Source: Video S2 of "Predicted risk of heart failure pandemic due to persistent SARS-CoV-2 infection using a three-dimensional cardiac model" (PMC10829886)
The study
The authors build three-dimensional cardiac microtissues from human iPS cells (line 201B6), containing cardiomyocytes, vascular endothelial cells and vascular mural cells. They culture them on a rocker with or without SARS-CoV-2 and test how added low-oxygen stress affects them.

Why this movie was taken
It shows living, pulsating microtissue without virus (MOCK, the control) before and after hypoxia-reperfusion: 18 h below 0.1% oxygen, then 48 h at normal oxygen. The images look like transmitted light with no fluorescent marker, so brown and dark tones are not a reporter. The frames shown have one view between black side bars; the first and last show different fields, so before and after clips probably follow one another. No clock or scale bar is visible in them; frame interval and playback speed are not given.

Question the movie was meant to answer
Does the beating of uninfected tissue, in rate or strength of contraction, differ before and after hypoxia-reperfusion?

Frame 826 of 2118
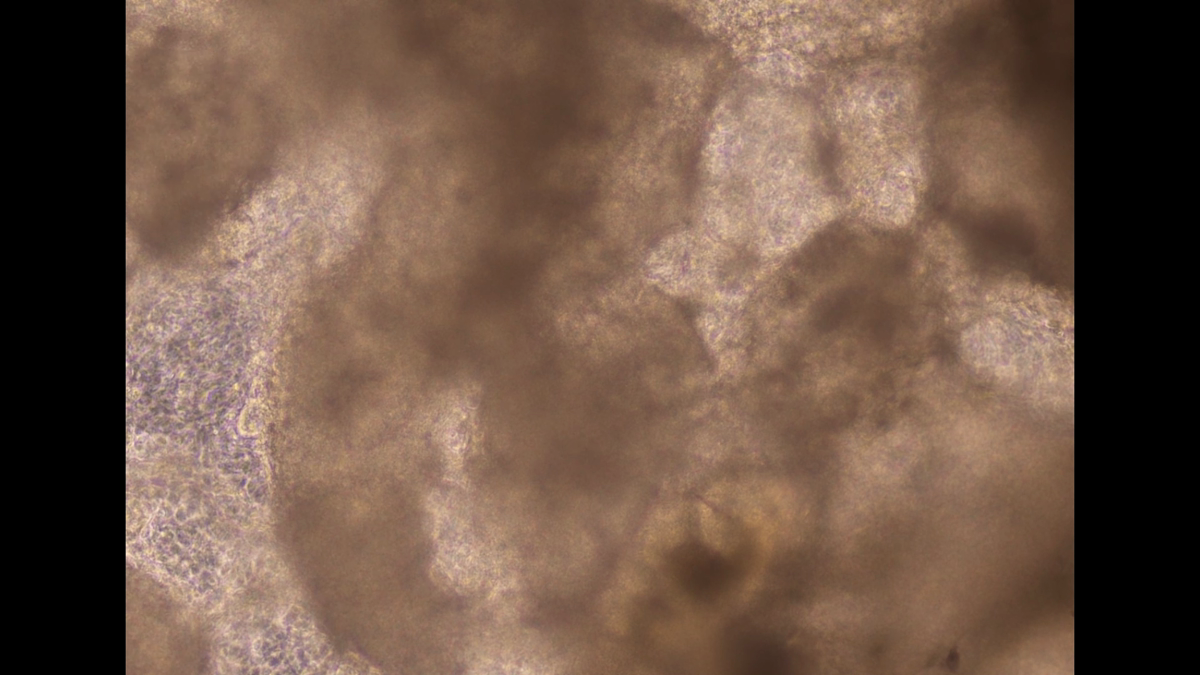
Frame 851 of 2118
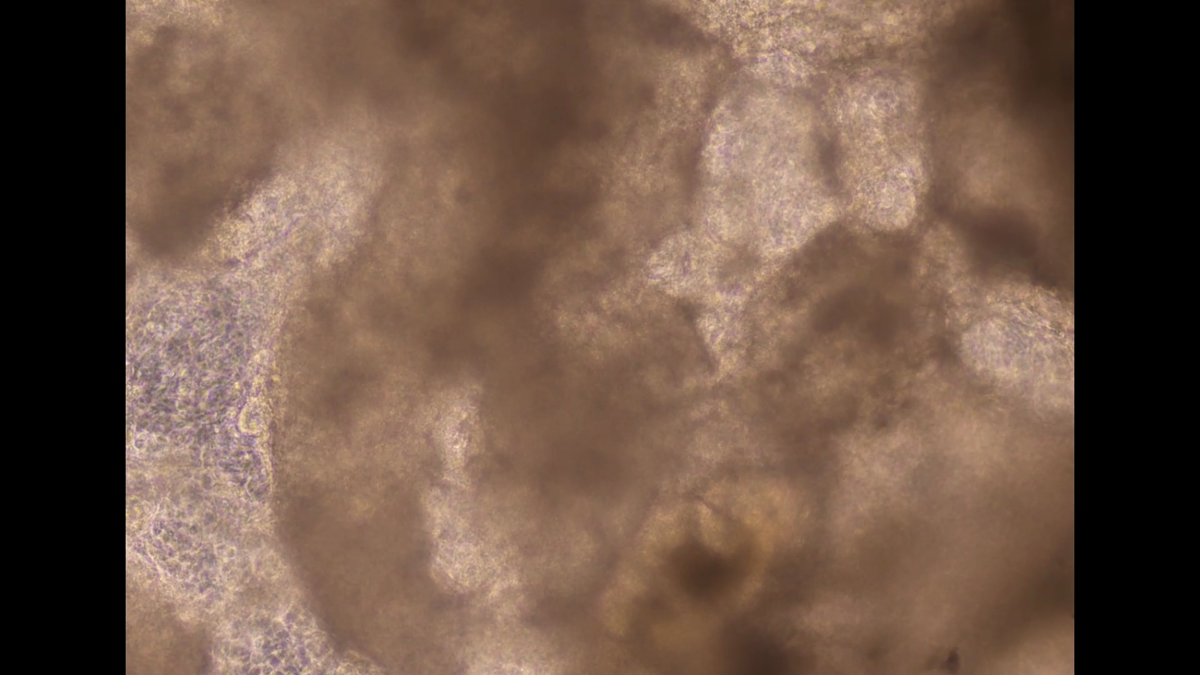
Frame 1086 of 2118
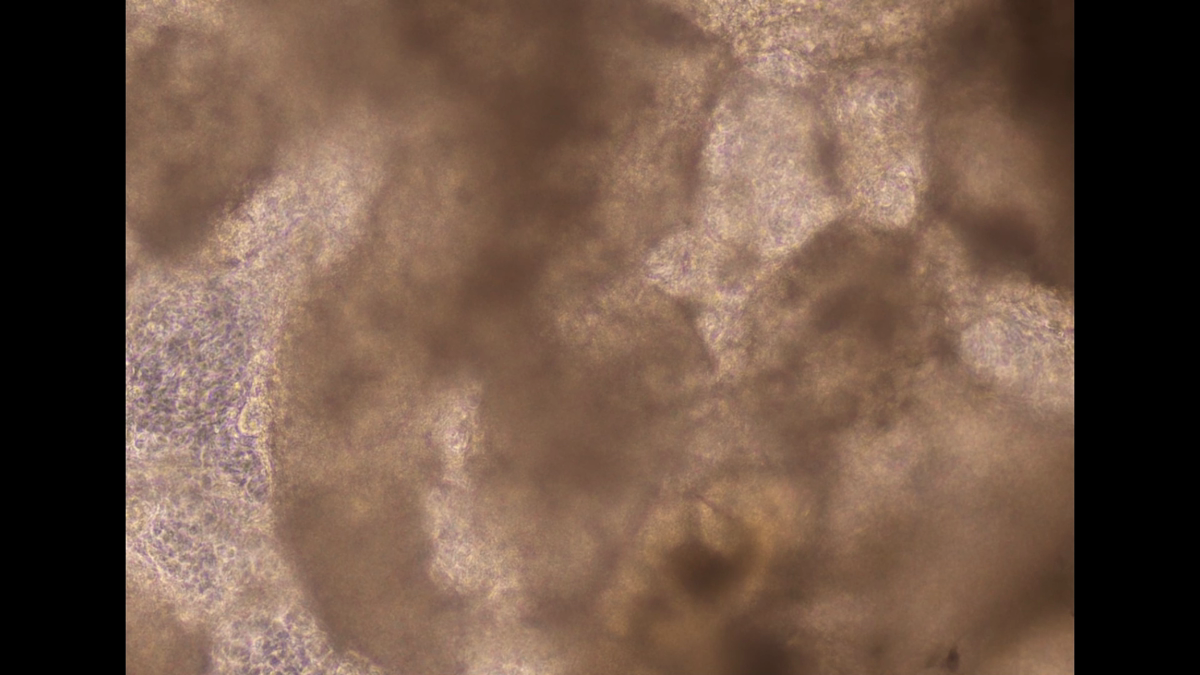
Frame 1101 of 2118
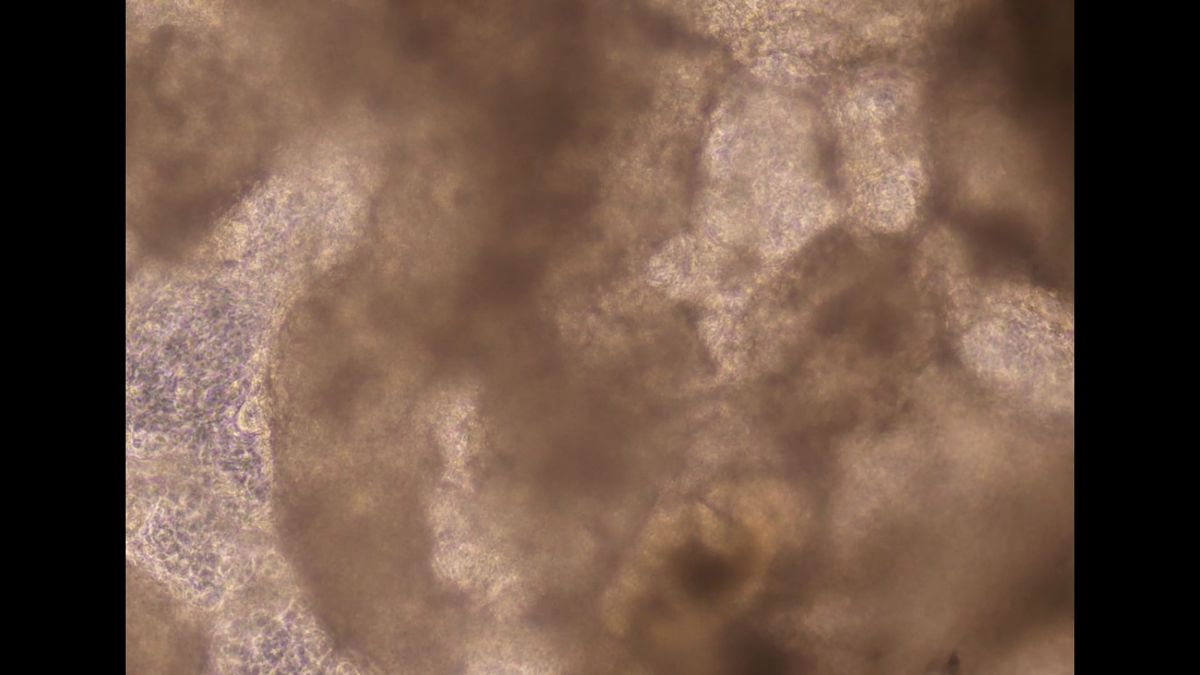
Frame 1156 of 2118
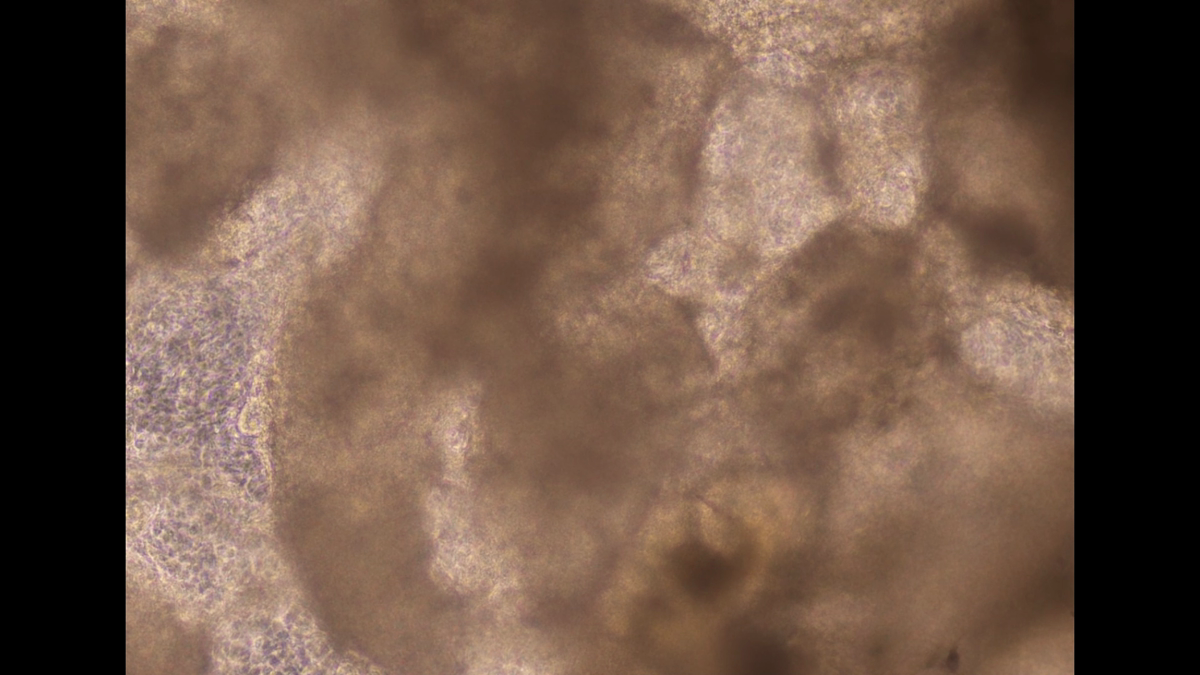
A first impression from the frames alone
Delay between thin sheet and thick mound is direction-dependent: long when the sheet leads, short when the mound leads. Tracked in the notes: near 837 the mosaic moves from about frame 817 and the mound only 12-16 frames later. Near 113 the mosaic probably led by a similar margin, but under caption blur. Near 1097 the mound leads and the mosaic follows about 4 frames later. Established: excitation passing from a small or thin source into a large coupled mass is slowed by source-sink mismatch, while the reverse direction is easy. Inference: the thin-to-thick border may act as a direction-dependent delay. This goes beyond the notes' explanation of changing pacemaker sites, because a change of site alone does not predict unequal delays. Only one or two beats go in each direction, and passive pulling by the mound could advance the apparent motion of the mosaic near 1097. The mosaic's own late relaxation argues partly against pure dragging.

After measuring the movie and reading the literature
Apparent one-way beat delay is passive pulling
In uninfected lab-grown human heart tissue, a thin cell sheet that seemed to beat well before a thick mound in one of three usable beats was probably being pulled by a contracting mass at the corner of the picture, so the movie gives no good evidence of a one-way delay.

The test that would settle this, electrical or calcium mapping, cannot be run on a transmitted-light movie. What follows concerns motion in one field and three usable beats.

The first reader saw a thin cell mosaic move 12-16 frames before a thick mound in one beat but lag about 4 frames behind it in another, and proposed a border that slows excitation one way. The raw timing is real: 12.8 frames in beat 833, 3 frames in beat 1093. Yet only every fourth frame is available, and with a fixed displacement threshold the lags become nearly equal, -5.6 and +4.6 frames.

The early motion of beat 833 looks passive. Mosaic, thick fold and lower-middle tissue start in the same sample; the motion is mainly downward, pauses, and then reverses. Its edge cuts through thick tissue, not the thin/thick border. The upper mosaic gains area, as it does in all three beats. In three of three beats the mosaic's main upstroke is within one sample of the mound.

The strongest early shortening, about 2.6%, is at the bottom-left corner, where a brown mass enters the frame. The corner leads in one of three beats and shortens late in two of three. A fit of passive stretch plus one shared contraction places it 20 and 22 frames later, relative to the mound, than in beat 833, turning a 12-frame lead into lags of about 8 and 10 frames. Simulations recovered known shifts to within 6 frames.

Evidence against this reading must be kept. Three of 20 window and strain choices gave shifts of 0-6 frames, in windows with weak strain; one small window shortened early in beat 485. Weaker shortening, 0.6-0.8%, also occurs beside the lower mosaic border and in the fold, so the mosaic may not be wholly passive. Stretch may hide a late onset. Near-equal delays are therefore an inference, about 60% likely; that the mosaic lead is mainly pull is about 80% likely. Independent pacemakers firing close together also remain possible.

The timing pattern varies more between beats here (map correlations -0.13 to 0.62) than in the two other movies (0.69-1.0). The paper reports only tissue-level rate and amplitude; Figures 1-3, the graphical abstract and the supplement text show no regional timing. Contraction order differing from excitation order, with possible passive stretch, is known in hiPSC sheets, and geometry-dependent conduction delay is shown electrically. The one-way delay is best read as a motion artefact; interest is low.

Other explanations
1. One-way thin-to-thick delay at the mosaic border. For: raw lags 12.8 against 3 frames; weak shortening beside the border. Against: early motion crosses the border in the same sample, the upper mosaic gains area, main-phase lags are -1.7 to +2.0 frames, fixed-threshold lags are nearly equal. About 7%. 2. Unequal delay by direction between corner and field. For: masking by stretch and 3 of 20 divergent fits. Against: 17 of 20 fits and the simulations. About 15%. 3. Independent pacemakers firing close together in beat 833. For: its main-wave sequence resembles beat 485 (correlation 0.62). Against: the corner shortens within about 20 frames of the field in 3 of 3 beats although beats are 260-350 frames apart. About 15%. 4. Stage or focus movement. Against: mound moves under 0.2 px at 825; resting noise about 0.03 px. Under 3%. 5. Corner stretch triggers the field. Untestable here. About 5%.

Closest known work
Nearest, passages opened: PMC7511828, motion vectors with field potentials in hiPSC-cardiomyocyte sheets: excitation spreads one way but contraction starts at multiple sites, and the centre may be passively stretched. Same: motion order need not equal excitation order. Differs: flat sheet, with pacing. LEFT AS NEW: only a change of leading region in one 3D microtissue field over three beats, an instance rather than a principle. PMC6610482 (passages opened): narrow-to-wide patterning of atrial-like hiPSC-cardiomyocytes gives conduction delay and block, including unidirectional block, at fast pacing; it is the proposed mechanism shown by optical mapping. Differs: controlled geometry and electrical signal. PMC6864514 (passages opened): pacemaker spheroids driving a monolayer as a source-sink model; engineered border, calcium mapping. PMC7645446 (abstract only): iPSC cardiac microtissue pulsation measured by particle displacement.

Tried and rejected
Displacement onset as activation time: reproduces the claim but mixes pull with contraction. Two-template fit of left-side displacement: residual falls from 13.9% to 3.3%, but competing minima, so not used for delays. Upstroke-speed centroids: about one sample or less. Beat 113: blur error about 1 px; raw traces there show upper-left motion by 105-109, before the large mound motion at 113, so a mosaic lead is not excluded. Opposite pre-motion in the post-reperfusion clip (66-70 of 70 blocks): reference may not be at rest. Claim of shortening only in the corner: withdrawn, weaker shortening exists elsewhere. Frame rate unknown, so no milliseconds.

